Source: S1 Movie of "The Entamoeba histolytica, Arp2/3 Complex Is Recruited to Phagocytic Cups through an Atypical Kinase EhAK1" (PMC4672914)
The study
The authors work on the parasitic amoeba Entamoeba histolytica, which takes up red blood cells and other cells. They examine EhARPC1, the amoebic version of the p41 subunit of the actin-branching Arp2/3 complex, using imaging of fixed and living cells, changes in its expression level, and binding experiments.

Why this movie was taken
It is part of the basic description of EhARPC1 in living, motile cells, here during pseudopod formation. Trophozoites expressing EhARPC1 with GFP fused to its amino end were allowed to settle on a glass-bottom dish held at 37°C and filmed by confocal microscopy. There is one panel, with one colour: green is GFP-EhARPC1. No membrane or actin marker is shown. Stated frame interval 10 ms, which fits the printed clock (0 to 1.680 s over 169 frames). Scale bar 10 µm.

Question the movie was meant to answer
Where is GFP-EhARPC1 in a moving amoeba, and does its distribution change in any way as pseudopods form?

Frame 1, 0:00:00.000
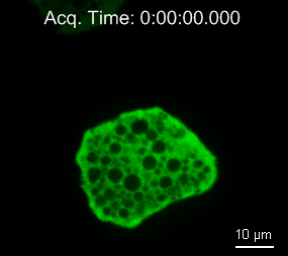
This Entamoeba histolytica trophozoite is a crawling, voracious phagocyte whose cytoplasm is crowded with vacuoles, and in this first frame it carries GFP-EhARPC1 throughout the cytosol and most strongly along its edge. In other eukaryotes, ARPC1 (p41) is one of the seven subunits of the Arp2/3 complex, which, once activated at the membrane, starts new actin branches on the sides of existing filaments. The resulting network pushes the membrane outward, while myosin-driven cortical contraction can drive cytoplasm into pressure-powered blebs, another way amoebae make pseudopods. The experiment asks whether EhARPC1 gathers where a pseudopod forms.

The cell is spread about 35 µm across and angular, with no distinct pseudopod yet. The round vacuoles, probably endosomes and phagosomes, exclude the protein, and none has a clear bright coat that would suggest assembly on its surface. The cortical band is uneven, broadest along one flank. That could mean EhARPC1 is bound to cortical actin, but this rim is also largely free of vacuoles, so more cytosol per volume would brighten it too; without a volume or actin marker, the frame cannot separate these. A neighbouring trophozoite is much dimmer, probably from lower expression or a different focal height.

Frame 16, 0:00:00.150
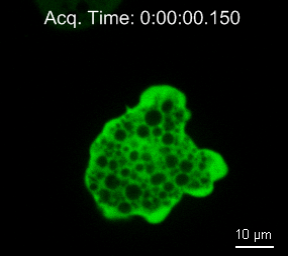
The trophozoite is pushing out several rounded pseudopods at once, and each advancing tip is filled with GFP-EhARPC1. A small bud at one corner swells, partly subsides, then widens into a lobe. A second cap appears at the next corner and others follow along the lower margin. Vacuoles move into the lobes but stay behind the caps, so cytoplasm is streaming in.

The smooth, hemispherical tips suggest pressure-driven blebs, with EhARPC1 perhaps joining a cortex rebuilt beneath the membrane. Branched-actin pushing could also contribute. The printed clock implies about 40 µm/s, whereas published maps of cytoplasmic flow in these amoebae reach only about 2 µm/s (PMC11302856). The true interval is therefore probably much longer, and I would not judge mechanism from speed.

The flank that had the broad band has drawn inward between the lobes and its band has thinned, so the enrichment moves with the changing cell edge. The caps outshine the inner cytoplasm, suggesting recruitment, but vacuole-free or thicker cytoplasm could also explain this.

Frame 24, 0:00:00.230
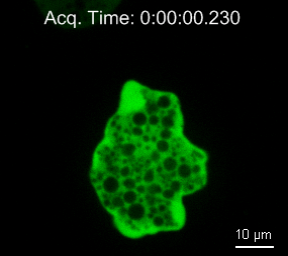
The trophozoite is moving its protrusive activity to new sites, and EhARPC1 enrichment follows. The side lobe that led earlier has stalled and drawn back about 5 µm; vacuoles have moved up to its edge and its thick cap has shrunk to a thin rim. Meanwhile the lower margin has advanced in bright lobes, and late in the interval a new bulge opened from the flank of the upper lobe, so the cell is now longer and narrower.

That bulge is strongly and almost evenly filled with GFP-EhARPC1, with a sharp boundary against the vacuolated cytoplasm. Its rounded front and intact boundary fit a bleb, with the old cortex probably holding back vacuoles while cytosol flows through; its appearance within one frame adds little while the true interval is uncertain. Signal throughout its volume, not just beneath the membrane, makes inflow of organelle-free cytosol a serious explanation. It does outshine the vacuole-free patches in the cell centre, so EhARPC1 may also be retained there, perhaps on new actin. Either way, the enrichment is transient, strongest in growing pseudopods.

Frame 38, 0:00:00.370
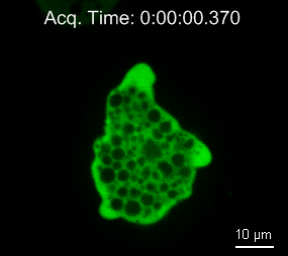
The trophozoite has spent one set of pseudopods and started another, and EhARPC1 enrichment has come and gone with them. The bright bulge on the upper lobe lost its sharp inner boundary within about 50 ms of clock time as vacuoles moved in and its signal fell towards that of the cytoplasm. Small blebs then appeared at scattered sites, most going no further, before two took over: a broad cap that narrowed into a leading pseudopod about 4 µm ahead of the old front, and a round bleb on the side lobe that had stalled. The opposite margin drew in about 3 µm, so contraction there may be driving cytoplasm forward.

Each new cap again starts vacuole-free and filled throughout, consistent with a temporary barrier, perhaps the old cortex, that later breaks down. Faint haze outside the edge just before the upper cap appeared suggests it began out of focus, so its sudden onset may be exaggerated. Recruitment and cytosol inflow remain unresolved.

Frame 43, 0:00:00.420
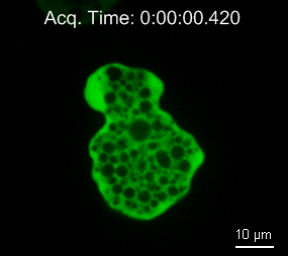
The trophozoite's leading pseudopod has stopped advancing and is spreading sideways, with EhARPC1 following the new outgrowth. Vacuoles broke into the pseudopod tip within one frame, leaving the strongest cap on its right shoulder. A bud then appeared on the left shoulder and swelled into a broad lobe about 7 µm beyond the old flank, bright throughout as it grew, while vacuoles pushed into its upper part. This sequence fits one bleb being invaded as pressure opens the next weak stretch of cortex.

Cytoplasm is clearly being carried forward: a large round body about 5 µm across moved about 6 µm toward the narrowing neck. It started out only partly excluding GFP-EhARPC1 and has darkened steadily, so it could be the nucleus or a large vacuole coming into focus. The side lobe's cap shrank as it withdrew about 2 µm, and the small rear corner protrusion was absorbed, consistent with contraction behind.

Vacuole-poor cytoplasm at the neck briefly brightened, yet stayed dimmer than the caps. Vacuole exclusion therefore probably explains part of the enrichment, leaving room for EhARPC1 retention or greater thickness.

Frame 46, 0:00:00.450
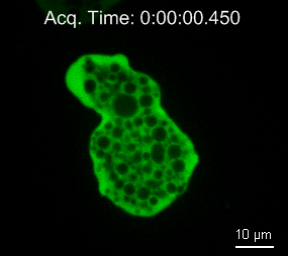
The trophozoite is now committing to one leading pseudopod and hauling its cell body after it, with EhARPC1 enriched at each fresh extension of that front. The right-shoulder cap faded as vacuoles filled it, and vacuoles also entered the lower part of the left lobe. A new bright cap then grew from the upper-left tip, carrying the front about 5 µm forward with a smooth, curved boundary behind it. Vacuoles next breached its upper part, while the left flank swelled and a small bud rose beside the breach, both bright.

The large round body moved about 8 µm through the neck into the pseudopod, and the side lobe and rear drew in 1–2 µm. This supports forward flow, probably driven by contraction behind. The body is now about 6 µm across and nearly as dark as the vacuoles, so a large vacuole is more likely than the nucleus.

The cap was again evenly bright, without a distinct submembrane layer, and enrichment vanished wherever vacuoles arrived. That strengthens the case for organelle-free cytosol contributing much of it, though EhARPC1 bound to a short-lived actin network could also disperse this way.

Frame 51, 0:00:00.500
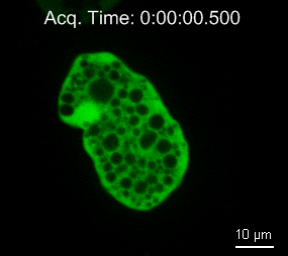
The trophozoite has nearly stopped extending its front and is filling in behind it, with EhARPC1 enrichment shifting to the crook between pseudopod and cell body. The broad left cap thinned as vacuoles reached it, and the small bud beside it flattened. The crease of the neck then became the brightest point in the cell and stayed so for several frames without advancing. Next, within a single frame, a vacuole-free patch about 7 µm across filled most of the cleft. This is probably a bleb into the concave crook; in Dictyostelium, blebs favour concave membrane (PMC5532237). An out-of-focus bulge entering this plane could exaggerate its suddenness.

The large vacuole moved another 7 µm, deep into the pseudopod, as the rear drew in about 2 µm and the side lobe's corner rounded off, so the body is catching up.

Because the crease was bright before it expanded, enrichment there did not need outgrowth: EhARPC1 may gather first, or vacuole-poor cytoplasm may simply be squeezed into the crease. The new patch is brightest inside rather than beneath the membrane, so local thickness or cytosol inflow also remains plausible.

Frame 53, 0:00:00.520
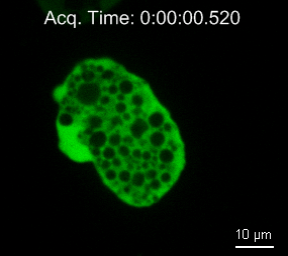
The trophozoite is changing direction: its former front has stalled and drawn back about 1.5 µm, while the GFP-EhARPC1-rich outgrowth in the crook has become a pseudopod extending about 8 µm along the flank toward the rear. The commitment to one front that I described at 0.450 s was short-lived.

The bright patch first stretched from the cell interior to the flank. Its inner end then dimmed as vacuoles moved in, leaving the strongest signal in the vacuole-free lobe. This fits organelle-poor cytosol pouring outward, with EhARPC1 carried in it or bound to a transient actin network. The large vacuole and its neighbours shifted 3–4 µm toward this flank, so cytoplasm is being redirected.

A bleb about 3 µm wide also popped out beside the large vacuole within one frame. It is vacuole-free yet dimmer than the large lobe, so vacuole exclusion alone does not set brightness; greater lobe thickness or EhARPC1 retention could explain the difference.

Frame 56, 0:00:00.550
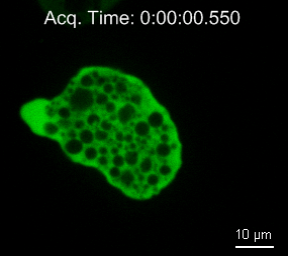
The trophozoite has redirected its outgrowth again: the small bleb beside the large vacuole, not the larger lobe in the crook, has become the leading pseudopod, so the crook's lead at 0.520 s was short-lived. The bleb first broadened along the flank, then within one frame surged about 5 µm into a wedge whose base reached the edge of the crook lobe. In that same frame vacuoles poured into the lobe, and its EhARPC1 enrichment shrank to a rim. Cytosol may have been squeezed sideways from lobe to bleb, or pressure may simply have been released through the weaker cortex.

The pseudopod then narrowed and took vacuoles into its base while its tip kept going, a further 3 µm or so, making nearly 10 µm in all. The old front and the rear each drew in about 2 µm, consistent with contraction feeding it.

The initially dim bleb became as bright as the lobe once it enlarged. This favours thickness and cytosol inflow, though EhARPC1 recruitment during growth would look similar; still no distinct submembrane layer is visible in the cap.

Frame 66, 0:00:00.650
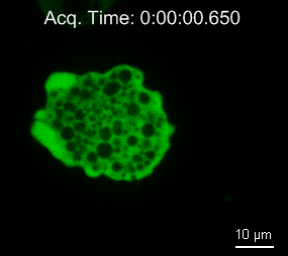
The trophozoite has lost its single leading pseudopod and is protruding at many points around its edge, with EhARPC1 enrichment spreading to the new outgrowths. The pseudopod first reached about 2 µm farther, then was absorbed into the rounding body as the rear drew in about 5 µm. Small buds next appeared along the former crook flank, where bright, vacuole-free cytoplasm merged into a band about 15 µm long. By the end, an 8 µm lobe had formed at the former front shoulder, and the opposite margin had become scalloped. Such scattered blebbing fits pressure from cortical contraction, with no single weak stretch of cortex dominating.

Faint haze near the lobe's future site at 0.600 s suggests it began outside the focal plane. The large vacuole faded gradually over the same period, so cytoplasm is probably shifting in height too.

The lobe and band are again filled throughout, while vacuole-filled protrusions at the top lack equal enrichment. EhARPC1 therefore tracks organelle-poor cytoplasm more closely than protrusion itself, though retention on transient actin remains possible.

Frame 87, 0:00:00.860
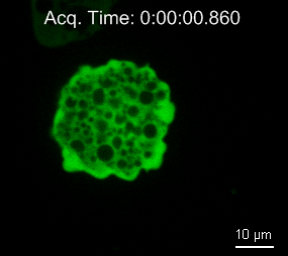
The trophozoite is blebbing around its whole edge without going anywhere, and EhARPC1 enrichment appears and fades with each bleb. The former crook band and shoulder lobe were overtaken by vacuoles or withdrew within about 30 ms of clock time. A bleb on the opposite shoulder then became a short, vacuole-filled pseudopod, but it too was absorbed as the cell rounded from about 37 to 32 µm across. The largest vacuole moved less than 1 µm, so contraction is probably pressurising the cell without any one front winning.

Two sequences are telling. A bright cap filled the concave bay beside that pseudopod, again fitting a preference for concave membrane, then was invaded and thinned. One rear corner blebbed, took in vacuoles, flattened to a bright rim and blebbed again, suggesting a persistently weak cortex.

The pseudopod lost its bright cap while still standing, so EhARPC1 enrichment marks fresh, vacuole-free outgrowth rather than protrusion generally. The lingering rim could be cortical EhARPC1 or simply vacuole-free cytosol.

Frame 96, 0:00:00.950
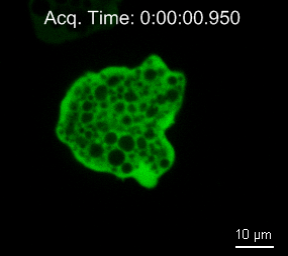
The trophozoite is breaking its symmetry: blebbing is now concentrated on one side, and EhARPC1 enrichment follows each new bleb there. The side bleb swelled into a broad lobe, vacuoles filled it, and a round bleb opened at its far shoulder. Vacuoles then invaded that bleb too, and another cap formed beside it, leaving a pseudopod about 5 µm beyond the old edge. Below a deepening cleft, a second lobe also filled with vacuoles before a bright bleb emerged from its base.

The opposite side became smoother and its lower corner drew in about 4 µm, while the largest vacuole moved about 3 µm toward the protruding side. Contraction there is probably driving cytoplasm into the new lobes.

The withdrawn margin keeps a bright, vacuole-poor rim, so modest edge enrichment is not unique to growing pseudopods; it could be cortical EhARPC1 or vacuole-free cytosol. The strongest signal remains in fresh blebs, filling them rather than lining the membrane, so inflow and recruitment are still unseparated.

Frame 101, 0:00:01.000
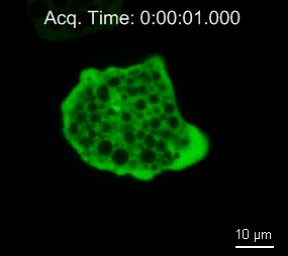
The trophozoite has gathered its scattered blebbing into one leading pseudopod, and the strongest GFP-EhARPC1 signal travels with it. The cleft between the two lobes, already bright along its margin at 0.950 s, filled within one frame with a vacuole-free patch, another burst from a concave site like those in the crook and bay. As in the crook, enrichment preceded expansion. The patch lengthened along the margin, overtook the lower lobe and swelled outward to about 9 µm beyond that lobe's old edge.

Cytoplasm streamed after it: a large vacuole moved about 6 µm toward the pseudopod while its equally large neighbour moved only about 1 µm, so flow is local. The upper lobe drew in about 4 µm and the older basal bleb flattened, probably as pressure was released through the new outlet. Small blebs at two other corners grew no further.

Vacuoles are now entering the pseudopod's base, thinning the evenly bright cap, so cytosol inflow and recruitment remain unseparated. A compact EhARPC1 spot also appeared inside the cell and persisted; it could be a local actin-associated assembly, a surface fold or an aggregate.

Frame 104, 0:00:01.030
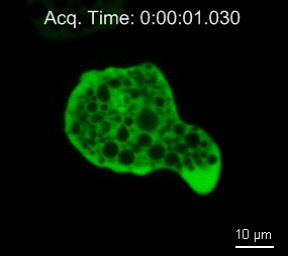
The trophozoite is extending its leading pseudopod while steering it, and the GFP-EhARPC1-rich cap moves to the new growing side. The cap first advanced outward behind a sharp front of vacuoles. Vacuoles then invaded its upper part while the lower side swelled, turning the tip toward the basal margin and carrying it about 9 µm beyond the old edge there. As before, growth continues where vacuoles have not yet arrived, consistent with pressure opening successive stretches of weak cortex.

A vacuole near the pseudopod's base appears to move about 6 µm toward it, while the two large vacuoles farther back shift only 1–2 µm. The opposite upper corner drew in 2–3 µm and rounded off, so contraction there may be supplying cytoplasm. A round, partly GFP-excluding body about 5 µm wide sharpened into view behind the neck, probably moving in height as well; it could be the nucleus or a large vacuole not yet in focus.

The cap remains bright throughout, so recruitment and inflow are unresolved. The internal EhARPC1 spot dimmed only slightly and now forms the lower end of a broader bright patch, so it is part of a larger structure rather than an isolated aggregate.

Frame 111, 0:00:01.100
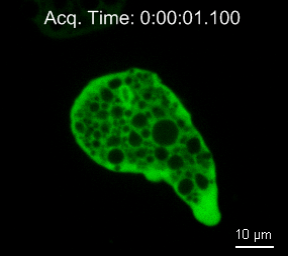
The trophozoite is pouring its body into the single leading pseudopod, becoming teardrop-shaped, with GFP-EhARPC1 still strongest at the tip. The tip paused while a bleb burst from the pseudopod's concave side, then advanced, about 8 µm in all, as that bleb merged into the widening base. The opposite neck cleft filled, briefly showing a bright, vacuole-poor band. Two vacuoles nearly 4 µm wide now sit behind the narrowed cap. The rear has smoothed and drawn in about 1.5 µm, so contraction there may be driving the flow. A new bud at the pseudopod's base offers another outlet.

The large round body moved about 5 µm forward, widened to nearly 7 µm and became almost as dark as the vacuoles, so it is probably a large vacuole coming into focus.

The bright patch inside the cell has sharpened into an outline around an elongated area, roughly 3 by 5 µm. Its interior matches the surrounding cytosol instead of being dark, which argues against an EhARPC1 coat on a fluid-filled vacuole. A ring-shaped actin assembly is possible, since actin rings in this amoeba contain Arp2/3 components (PMC10217974); a surface fold could look similar. The dark vacuoles lack such an outline.

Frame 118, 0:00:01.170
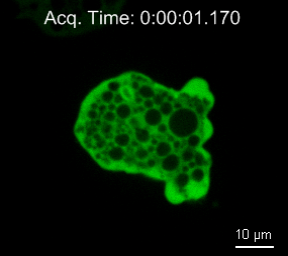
The trophozoite has abandoned its leading pseudopod and is redirecting outgrowth to the opposite flank, with GFP-EhARPC1 strongest in the new blebs. The flank's site was already bright and vacuole-poor at 1.100 s, so local enrichment may precede expansion, or the bleb had just begun. It swelled and widened along the margin, then split into scalloped lobes; small vacuoles filled the upper one before a fresh bright cap carried its edge about 8 µm beyond the old flank.

The old tip budded sideways, then drew back until it lay about 8 µm behind its position at 1.100 s. Its edge blurred during retreat, so it may also have lifted out of plane. The basal bud flattened, and a vacuole-free bleb about 4 µm wide then burst nearby within one frame, so pressure persists there.

The large vacuole moved about 5 µm toward the flank, following the new outgrowth, and is now about 7 µm wide and fully dark. The bright-outlined structure persisted through the shape change, making a fleeting fold less likely. Its interior still matches the cytosol, so a ring-like EhARPC1 assembly fits better than a coated, fluid-filled compartment.

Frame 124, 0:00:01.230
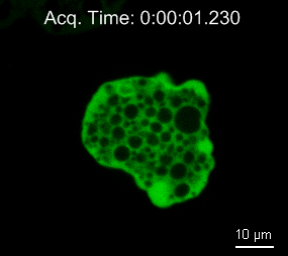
The trophozoite's switch to the opposite flank has also stalled, and GFP-EhARPC1 enrichment now moves to blebs opening in the concave parts of its outline. A round bleb about 6 µm wide burst from the margin beside the old tip within one frame, then held while vacuoles filled its base and reduced its bright zone to a cap. Two other notches followed: a broad bulge behind the fading upper lobe, and a bleb about 4 µm wide between the flank lobes. Finally, the cleft between the first bleb and the old tip filled within one frame, merging them around the brightest patch in the cell.

This strengthens the link with concave membrane, where cortex may detach more easily. The rear drew in about 2 µm, consistent with contraction sustaining pressure.

The bright-outlined structure persists but has changed orientation, and its outline has dimmed. Its interior is never as dark as the vacuoles, so a coated vacuole remains unlikely; a ring-like EhARPC1 assembly or a membrane fold is still possible.

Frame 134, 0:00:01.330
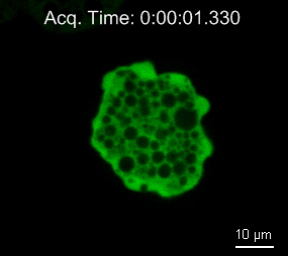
The trophozoite has returned to scattered blebbing without a leading front, and GFP-EhARPC1 enrichment again flits between short-lived outgrowths. The merged lobe that held the brightest patch budded once, then drew in about 3 µm as vacuoles reached its margin, and the concavity beside it straightened. Near the largest vacuole, a round, evenly bright bleb about 5 µm tall rose from the upper corner and within about 20 ms of clock time had shrunk to faint haze, so it partly left the focal plane as it withdrew. A lobe at the opposite shoulder lasted longer: vacuoles entered it, then a bright cap opened in the notch beside it. The largest vacuole moved less than 1 µm, suggesting pressure is being vented locally without net flow.

The bright-outlined structure was drawn to the base of that lobe and lost its separate outline. This favours a surface fold or out-of-plane bleb over a stable ring of EhARPC1. A 3 µm vacuole briefly showed a bright core, perhaps an invaginated pocket of cytosol.

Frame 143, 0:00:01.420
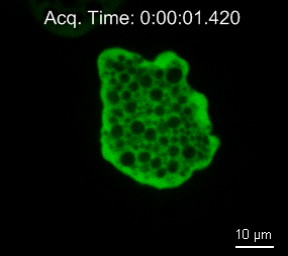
The trophozoite is again biasing its outgrowth toward one end without settling on a single front, and GFP-EhARPC1 enrichment still marks the newest blebs. A side lobe swelled first, and small vacuoles filled it within about 20 ms of clock time, leaving a bright cap on its lower shoulder. The upper lobe then budded into a pseudopod about 4–5 µm beyond the old edge; a 3 µm vacuole moved into it, and the bright cap thinned to a rim as the pseudopod widened. Within one frame, a bright, vacuole-poor band opened along the indented flank beside the largest vacuole, while another bleb rose at the upper shoulder. The opposite lower margin drew in 2–3 µm, consistent with contraction feeding these outlets.

Concavity is not required: the flank band fits that preference, but the pseudopod grew from an existing lobe. The largest vacuole faded gradually before disappearing, so it probably left the focal plane rather than emptying. Enrichment still fills fresh blebs, leaving inflow and recruitment unseparated.

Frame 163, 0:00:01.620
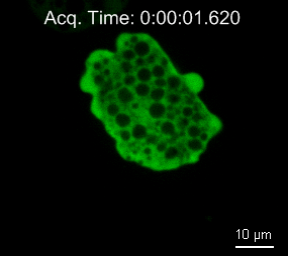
The trophozoite turns its upper-end bias into net movement, while GFP-EhARPC1 enrichment keeps shifting to the newest outgrowths. Bright cytosol first filled the notch between the two upper lobes, spread over one shoulder, then pushed out a tapered pseudopod that reached roughly 9 µm beyond the old margin. Within about 40 ms of clock time the pseudopod had drawn back 3–4 µm, filled with vacuoles and lost its bright cap, while a bleb beside it brightened, took in vacuoles and budded again.

The rear drew in about 5 µm, and a large central vacuole moved about 5 µm forward late in the interval, so body and cytoplasm advanced together. Rear contraction probably drives this.

On the flank, a low, vacuole-poor bulge persisted before a round bleb about 5 µm wide emerged there, probably through locally weak cortex. Its convex starting site again shows concavity is optional. The bleb is evenly bright, without a submembrane layer, so organelle-free cytosol could explain the enrichment; EhARPC1 recruitment is not excluded.

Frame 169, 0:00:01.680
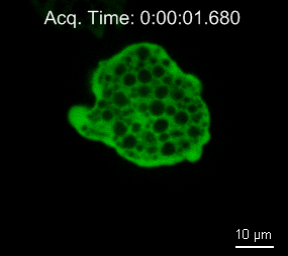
The trophozoite ends the movie by abandoning its upper-end lead and opening a new pseudopod on one flank, so the net movement I described at 1.620 s was not sustained. The shoulder bleb beside the upper lobes first swelled into a bright cap and held for about 20 ms of clock time, then blurred and shrank to a rim, probably withdrawing partly out of focus. As it dimmed, a vacuole-free patch burst from a shallow notch farther down that flank. Haze there one frame earlier suggests it began outside the plane.

The patch became a pseudopod about 6 µm beyond the old edge, with vacuoles and axial streaks behind its GFP-EhARPC1-rich cap, consistent with streaming. Elsewhere the cell drew in 1–4 µm and the round flank bleb flattened as vacuoles entered, so pressure probably shifted to the new outlet.

GFP-EhARPC1 thus redistributes dynamically, strongest in new pseudopods. Without a volume or actin marker, the movie cannot distinguish recruitment onto actin from organelle-free cytosol.

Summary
This *Entamoeba histolytica* trophozoite moves by repeatedly opening rounded pseudopods, probably pressure-driven blebs, then filling them with vacuolated cytoplasm. GFP-EhARPC1, a subunit of the actin-branching Arp2/3 complex, occupies the cytosol and an uneven edge band at 0 s. By 0.150 s it is brightest in several new lobes. One front dominates around 0.450 s, with a GFP-EhARPC1-rich cap at its tip and vacuoles streaming through a neck, but it stalls by 0.520 s. The cell rounds up and blebs around its whole edge at 0.650–0.860 s, forms another leading pseudopod at 1.000–1.100 s, then switches to the opposite flank by 1.170 s. After more scattered blebbing, it advances briefly by 1.620 s and opens a new flank pseudopod by 1.680 s. Margins opposite the outgrowths often draw in, consistent with cortical contraction supplying pressure, although myosin was not imaged. The cell centre moves about 0.35 µm per frame, or 35 µm/s by the printed clock, against a published median crawling speed of 0.38 µm/s (PMC10217974). The true interval is therefore probably nearer 1 s than 10 ms, and only the order of events is reliable.

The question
GFP-EhARPC1 is cytosolic, excluded from vacuoles, modestly brighter along much of the edge and strongest in fresh pseudopods, where it is typically about 1.3 times as bright as the brightest deep cytoplasm. Its distribution changes repeatedly: caps appear with outgrowth and fade as vacuoles enter or the lobe withdraws. The frames at 0.450, 1.170 and 1.680 s show caps on new lobes; 0.860 s shows the signal divided among many blebs. The movie therefore answers clearly where the protein is and that it redistributes, but only partly whether it is recruited. Caps are filled throughout and vacuole-free, generally with no peak just beneath the membrane, so cytosol inflow or thickness could brighten them. Recruitment onto branched actin is possible, but neither actin binding nor a requirement for EhARPC1 is shown.

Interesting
First, vacuoles are held behind many new caps, then break in within a frame or a few (0.370, 0.420 s). The old cortex may act as a temporary sieve. I am moderately confident of the barrier, less of its identity; imaging actin and membrane markers with GFP-EhARPC1 would test it, and free GFP or a volume dye would separate inflow from recruitment.

Second, some blebs open in clefts that were already bright before they expanded (0.500, 1.000 s), so enrichment can precede outgrowth. Among 51 newly opened sites, 63% were more concave than the typical stretch of edge, a modest excess over 50%, and some blebs start on convex edges (1.620 s). Membrane tension may favour detachment at concave sites, as in *Dictyostelium* (PMC5532237). Confidence is moderate to low; repeat the comparison in 3D in many cells, and perturb tension osmotically.

Third, leading pseudopods are repeatedly abandoned as others open (0.520–0.550, 1.170, 1.680 s). Outlets may compete for shared pressure. The switching is clear in this one cell, its cause uncertain; inhibit myosin, or weaken the cortex locally by laser ablation and see whether existing pseudopods stall.

